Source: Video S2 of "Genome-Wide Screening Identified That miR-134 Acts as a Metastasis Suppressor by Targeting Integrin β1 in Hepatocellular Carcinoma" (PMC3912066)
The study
The authors transfect cultured human SK-HEP-1 cells, used as a hepatocellular carcinoma line, with 646 individual human microRNA mimics and use time-lapse wound-healing assays to look for microRNAs that affect cell movement.

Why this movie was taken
It is one of three example movies from the screen; the others show a negative control and another microRNA. Here cells received the miR-891a mimic (50 nM) for 48 h, were plated around a culture insert for 24 h, and the insert was removed to leave a cell-free gap (the wound). It is a single panel of transmitted-light images with a 10× objective at 37 °C and 5% CO2; no fluorescent marker is described. The methods give one image every 30 min for 24 h; no clock or scale bar is visible in the first and last frames, and the file's frame count does not exactly match that schedule.

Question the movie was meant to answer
How do cells given miR-891a behave at the wound edges, and does the width of the gap change over time?

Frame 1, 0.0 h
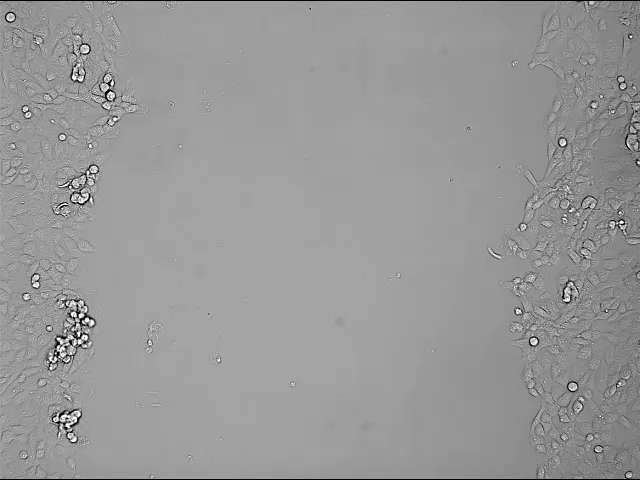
Two sheets of SK-HEP-1 liver-cancer cells now face each other across open substrate, each with a newly freed edge because the insert that held them apart is gone. In other adherent cells, such an edge triggers crawling: actin polymerisation driven by Rac and Arp2/3 pushes out a lamellipodium, integrin adhesions grip the substrate, and myosin II pulls the rear forward. SK-HEP-1 cells carry mesenchymal stem-cell markers (PMC4206444), so they may advance as loosely linked individuals rather than as a tight epithelium. The miR-891a mimic should load into Argonaute and repress matching mRNAs; after the pretreatment, target protein levels may already have shifted. The experiment asks whether that changes how the edges advance.

At this starting point, the gap spans roughly two-thirds of the field and is almost free of cells. Most cells behind both edges are flat and spread, so they are well attached. A few spindle-shaped or pointed cells already reach into the gap, mainly from the right-hand sheet, but one frame cannot show whether they are moving. Clusters of rounded, refractile cells sit along the left edge; they are probably loosely attached cells that piled up against the insert wall, and one frame cannot tell whether they are dying or still able to spread. Some isolated round cells could be in mitosis.

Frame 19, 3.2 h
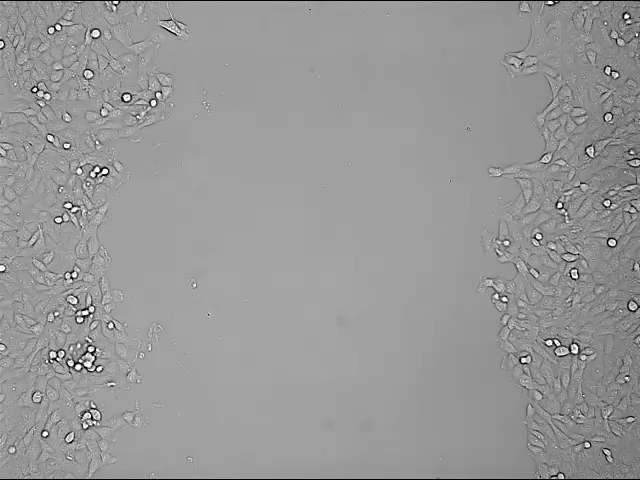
Both sheets have begun to crawl into the gap, which has narrowed by roughly an eighth, so cells given miR-891a can still migrate. Stationary debris in the gap rules out stage drift. Beside the largest left-hand cluster, the edge barely moved for the first hour, then bulged forward with broad, thin fronts. That lag probably reflects the time needed to polarise, build lamellipodia and form new adhesions.

The advance is uneven. On the right, pointed leader cells extend outward with concave stretches of edge between them, suggesting that some cell contacts hold and carry tension. At the upper left, one cell lies ahead of the sheet but is not a typical leader: it looks grainy and pitted at 2.1-2.5 h, then contracts into a thick, refractile body on a thin tail by 3.2 h. The tail may be a retraction fibre, so this cell is probably stressed rather than protruding strongly.

The round-cell clusters have loosened and shrunk while flat cells fill in around them. Many of these cells were therefore probably viable and are respreading, although some may have floated away. Without the control, the microRNA's effect remains unknown.

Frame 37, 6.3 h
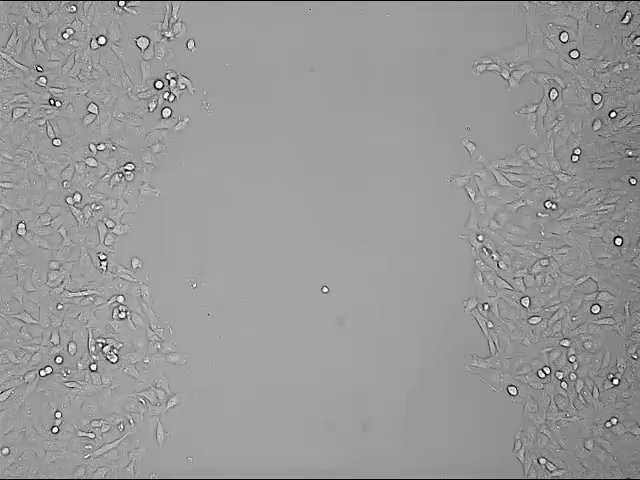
Both sheets keep crawling inward, and the gap loses about another 15% of its width, so SK-HEP-1 cells with miR-891a sustain migration after the initial lag. On the right, followers fill in around the middle leader and turn spindle-shaped, many pointing toward the gap; this probably reflects polarity and tension passed through contacts. The deep notch above them persists, and opposite it some left-edge cells stand almost alone, consistent with weak, mesenchymal-like cohesion.

Cells are also dividing. Within the left sheet, two of the isolated round cells at 4.7 h became tight pairs by 5.3 h, and the pairs then dulled as if respreading. Mitotic rounding explains at least some bright cells, and proliferation could add to gap filling, although edge advance still looks mainly like crawling.

Not every rounded cell divides. The tailed cell ahead of the upper left edge pulls into a ball by 4.2 h and breaks into a ring of blebs by 5.3 h, probably apoptosis, while neighbours crawl past the remnant. A different round cell entered the gap from the top and travelled in irregular jumps without spreading, probably drifting in the medium.

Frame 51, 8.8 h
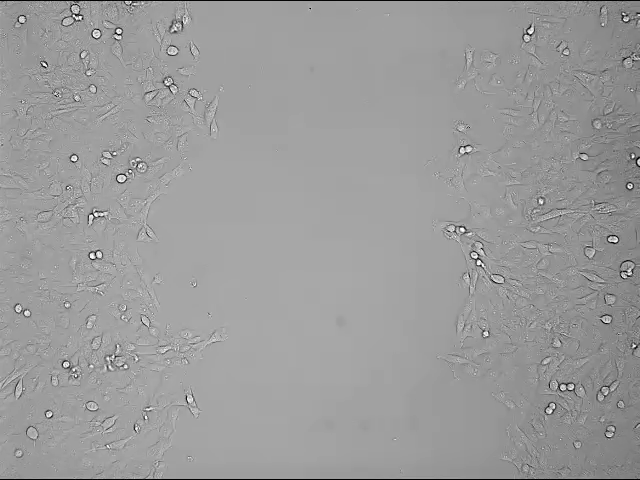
Both sheets keep invading, and the gap loses roughly another eighth of its width, so migration of the miR-891a-treated cells shows no clear sign of tiring. The apparent standstill near 7 h is a repeated image.

On the right, cells crawl into the deep upper notch until it is mostly filled. Free space on several sides probably lets cells there extend lamellipodia without contact inhibition of locomotion, although tension along the concave edge could also help. On the left, a strand of elongated cells pushes out of the lower edge after about 7.9 h, probably a leader with followers still loosely coupled to it. A small cell that separates ahead of the left middle edge moves forward until 7.4 h, then gains nothing toward the gap and slips along the edge by 8.8 h, so separation alone does not make a cell fast or directed. The bright speck farther out has not moved since the start and is debris, not a cell.

Front cells also divide: near the base of the strand, a round cell became a pair by 7.9 h, and by 8.4 h spread cells occupied that spot. Another large round cell sits at the edge where the strand then emerges, so its tip may include a freshly respread cell. The floating cell left without attaching, supporting drift.

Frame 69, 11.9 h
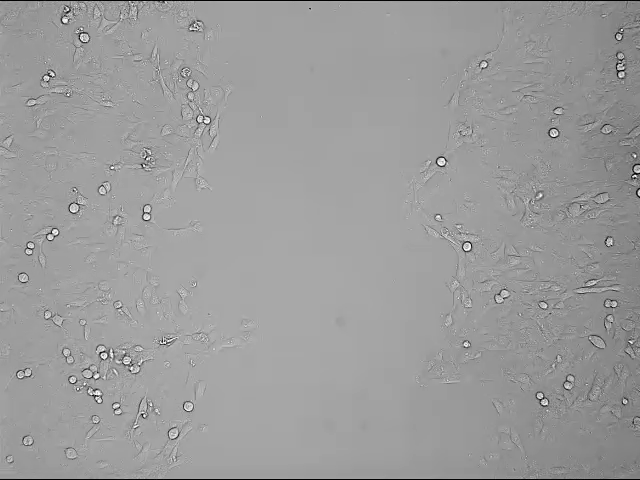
Both sheets keep crawling, and the gap loses roughly another eighth of its width; the brief standstills are repeated images, not cells pausing. The middle of the left edge, which had lagged, now advances, and takes in the small cell that had separated ahead of it. There, one cell pushes a broad front into the free bay while its long tail stays attached behind it, so protrusion probably outpaces myosin-driven rear release. The strand below gains less ground by the end as cells spread side by side near its tip.

Division and migration alternate at the front. At the lower right edge, a leader spindle gives way to a round cell at 9.8 h, a tight pair by 10.5 h, then flat cells that push farther out, so mitosis and respreading take about an hour. At the upper left front, a round cell at 10.9 h is a pair by 11.9 h.

One round cell breaks this rhythm. Just behind the right middle leader, a cell rounded by 9.8 h is still round and undivided at 11.9 h, about twice as long as the divisions beside it. It may be held in mitosis or be poorly attached; transmitted light cannot tell which.

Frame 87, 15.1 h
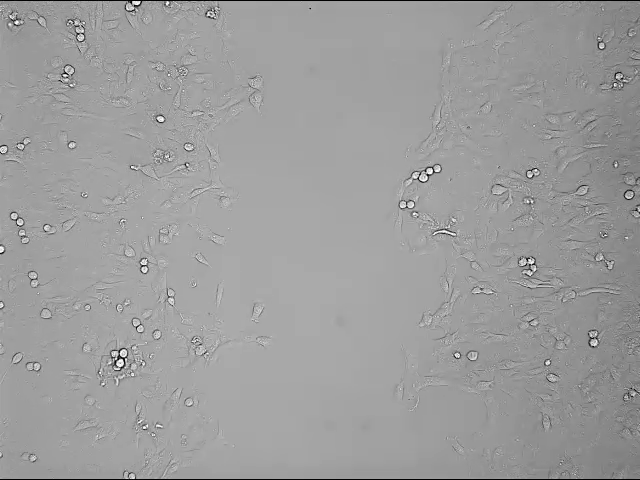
Both sheets keep crawling, and the gap loses roughly another 15-20% of its width, so the miR-891a-treated cells still show no clear slowing. The left middle, once the laggard, continues to catch up. Cells fill the bay around the long-tailed cell, and by 15.1 h several short spindles lie there with free substrate around them. Another cell sits apart just above the strand's tip, which gains little. This scattering fits weak cohesion and front cells crawling individually, though the frames do not show junction strength.

The right middle leader gains comparatively little while its tip fills with round cells, from two different causes. Neighbours round up and divide: one rounding at 13.7 h is a pair by 14.0 h, another rounding at 14.0 h is a pair by 15.1 h, and a separate pair lies just below. Among them, the cell that has been round since 9.8 h apparently stays round and undivided, so it is not in an ordinary mitosis. Mitotic cells in other lines dismantle most focal adhesions (PMC9106588), so rounding may pause protrusion locally. Meanwhile, cells above and below this tip advance and straighten the edge.

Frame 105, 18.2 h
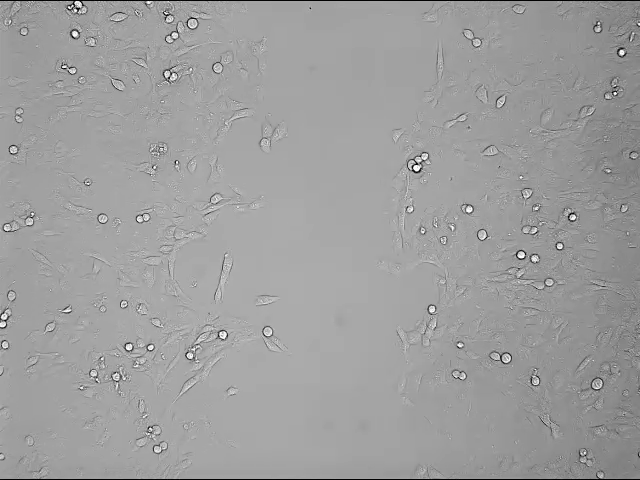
Both sheets continue to invade, and the gap loses roughly another 15% of its width, so migration of the miR-891a-treated cells persists; apparent pauses are again repeated images.

Division and crawling alternate quickly at the right front. The lower leader, a group of spindles through 16.1 h, includes a chain of four round cells, probably two daughter pairs, at 17.2 h. By 18.2 h only one is round and flat cells there reach farther into the gap, consistent with daughters rebuilding adhesions and resuming protrusion within about an hour. The tip above gains little. Some of its round cells are replaced, but one appears to stay round from image to image without dividing, while a broad, thin front pushes out just below it.

On the left, a cell stretches out of the sheet toward a spindle already stranded ahead of it: a narrow space still parts them at 16.8 h, and by 17.2 h they lie end to end as one long curved process. By 18.2 h the link to the sheet is gone and a long body with a smaller one at its end stands free, so the outer cell probably let go of its tail while keeping contact with the spindle. The upper leaders travel more along the edge than across the gap, so persistent motility need not always mean efficient closure.

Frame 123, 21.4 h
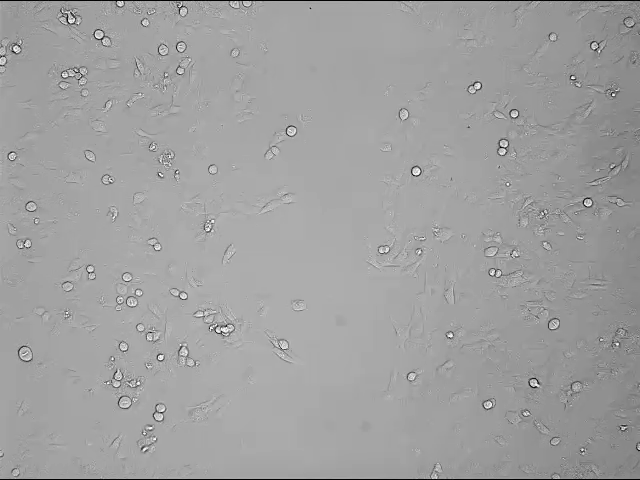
Both sheets keep crawling inward, and the gap loses roughly another 15-20% of its width, so miR-891a-treated cells still migrate late in the assay. Standstills are again repeated images.

At the right middle tip, the clump drops to one obvious round cell by 19.3 h as flat cells take the others' place, consistent with daughters rebuilding adhesions. The one that remains stays round and undivided through 21.4 h, far longer than the roughly hour-long mitoses around it, so it is probably arrested or failing. The broad front below continues to lead, and a round pair appears there by 21.4 h, so division shifts with the leaders. On the left, a separate cell above the strand's tip advances by itself, showing that crawling does not require pulling by neighbours. Beside it, the strand's own tip cell divides: round at 18.2 h, it is a pair by 18.9 h and two spindles by 19.3 h.

Round cells and pairs become more prominent within the lower left sheet. Some are mitotic: one unusually large round cell has a central bar, probably a metaphase plate, and may be polyploid. Lumpy, fragmented clusters nearby suggest some blebbing or death, so roundness alone cannot measure proliferation.

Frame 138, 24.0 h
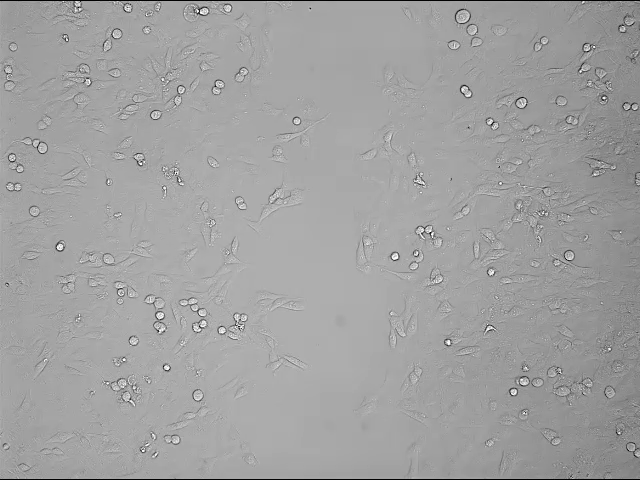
Both sheets keep invading, and the gap loses roughly another fifth of its width. Over 24 h it shrinks from about two-thirds to roughly a sixth of the field without closing. The miR-891a-treated cells therefore migrate throughout, but without the control this movie alone cannot show whether the microRNA speeds or slows them.

The oversized round cell in the lower left sheet becomes a large pair by 22.2 h and flattens by 23.1 h, supporting the earlier metaphase reading; its ploidy stays a guess. Front cells repeat this cycle. At the left strand's tip, two cells divide almost together, giving four small round cells by 22.4 h and spindles reaching into the gap by 23.1 h. In the broad leading front at the right middle, a round cell at 22.4 h is a pair by 23.1 h and spread cells by 24.0 h.

Not every rounded cell recovers: the right-hand tip cell that had stayed round without dividing blebs and shrivels by 22.2 h and remains as a lumpy remnant, probably apoptosis. Death after a long mitotic arrest would fit, but its chromosomes are not visible, and a cell that lost its adhesion could end the same way. The final image is sharper, so the apparent jump in flat-cell density is partly optical.

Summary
Two sheets of SK-HEP-1 cells crawl into open substrate after the insert frees their edges. Advance probably relies on actin-driven protrusion, new adhesions and myosin-driven rear release; none of these molecules is labelled. After a lag of about an hour beside the largest left-hand cluster of round cells, both edges move inward. The gap spans about 64% of the field at 0 h, 48% at 6.3 h, 37% at 11.9 h, 27% at 18.2 h and 17% at 24.0 h, and remains open.

The advance is uneven. Pointed leaders precede followers on the right, while the left front loosens into strands and separate spindles, clearly by 15-18 h, consistent with weak, mesenchymal-like cohesion. Many round cells clustered at the start probably respread. Cells also divide throughout, including at the fronts: they round up, appear as pairs, then flatten, usually within about an hour. Division adds cells, but the advancing fronts and separate moving cells show that crawling contributes strongly. A few cells bleb or shrivel, probably by apoptosis, including one at the upper left edge at 5.3 h and one at the right front at 22.2 h.

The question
Cells given miR-891a migrate from both edges throughout the 24 h, and the gap narrows from about two-thirds to a sixth of the field without closing. The frames at 0.0, 6.3, 11.9, 18.2 and 24.0 h show this. Narrowing is fastest early, about 2.5 percentage points of field width per hour in the first 6.3 h, and eases to about 1.7 in the last 12 h. Edge cells act as leaders, scatter as individuals and pause locally to divide.

The study's negative-control movie gives a reference: its gap narrows from about 58% to 42% of the field over the same frames, and the miR-134 movie's from about 57% to 45%. The miR-891a gap thus loses nearly three times as much width as the control gap, which suggests that miR-891a speeds closure. That is one field per condition, and starting gap width and sheet density differ, so replicates are needed, as is separation of crawling from proliferation. No movie identifies the target mRNA.

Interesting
First, leaders divide at the front, but one round cell at the right middle tip behaves differently. It appears to stay round from 9.8 to 21.4 h without dividing, then blebs and shrivels by 22.2 h, while neighbours round, pair and respread in about an hour and the tip lags at 11.9-18.2 h. Its identity is inferred from position in successive images and is least certain when cells crowd around it at 17.9-18.9 h. Prolonged mitotic arrest ending in death is known in cells given antimitotic drugs (PMC9520339); here it is a guess, and poor adhesion is an alternative. Test with a histone reporter, cell tracking and an annexin V or caspase reporter, comparing control and miR-891a cultures.

Second, left-front cells separate and some keep advancing alone (15.1-21.4 h). Separation is clear, and the single control movie keeps a more continuous edge at 15-24 h without such stranded spindles. Weak cadherin adhesion is a guess, and faster crawling alone could also scatter cells. Test by comparing replicate control-mimic cells, staining N-cadherin and VE-cadherin, and measuring neighbour-exchange rates.

Third, an unusually large round cell with a central bar (by 21.4 h) forms a large pair at 22.2 h and flattens by 23.1 h; another oversized round cell appears in the lower left sheet at 13.0-14.0 h. Division of the first is likely; polyploidy is speculative, perhaps arising from earlier failed cytokinesis. Large cells also occur in the control movie. Test with DNA-content measurement and chromosome counts, comparing the frequency of such cells between control and miR-891a cultures.

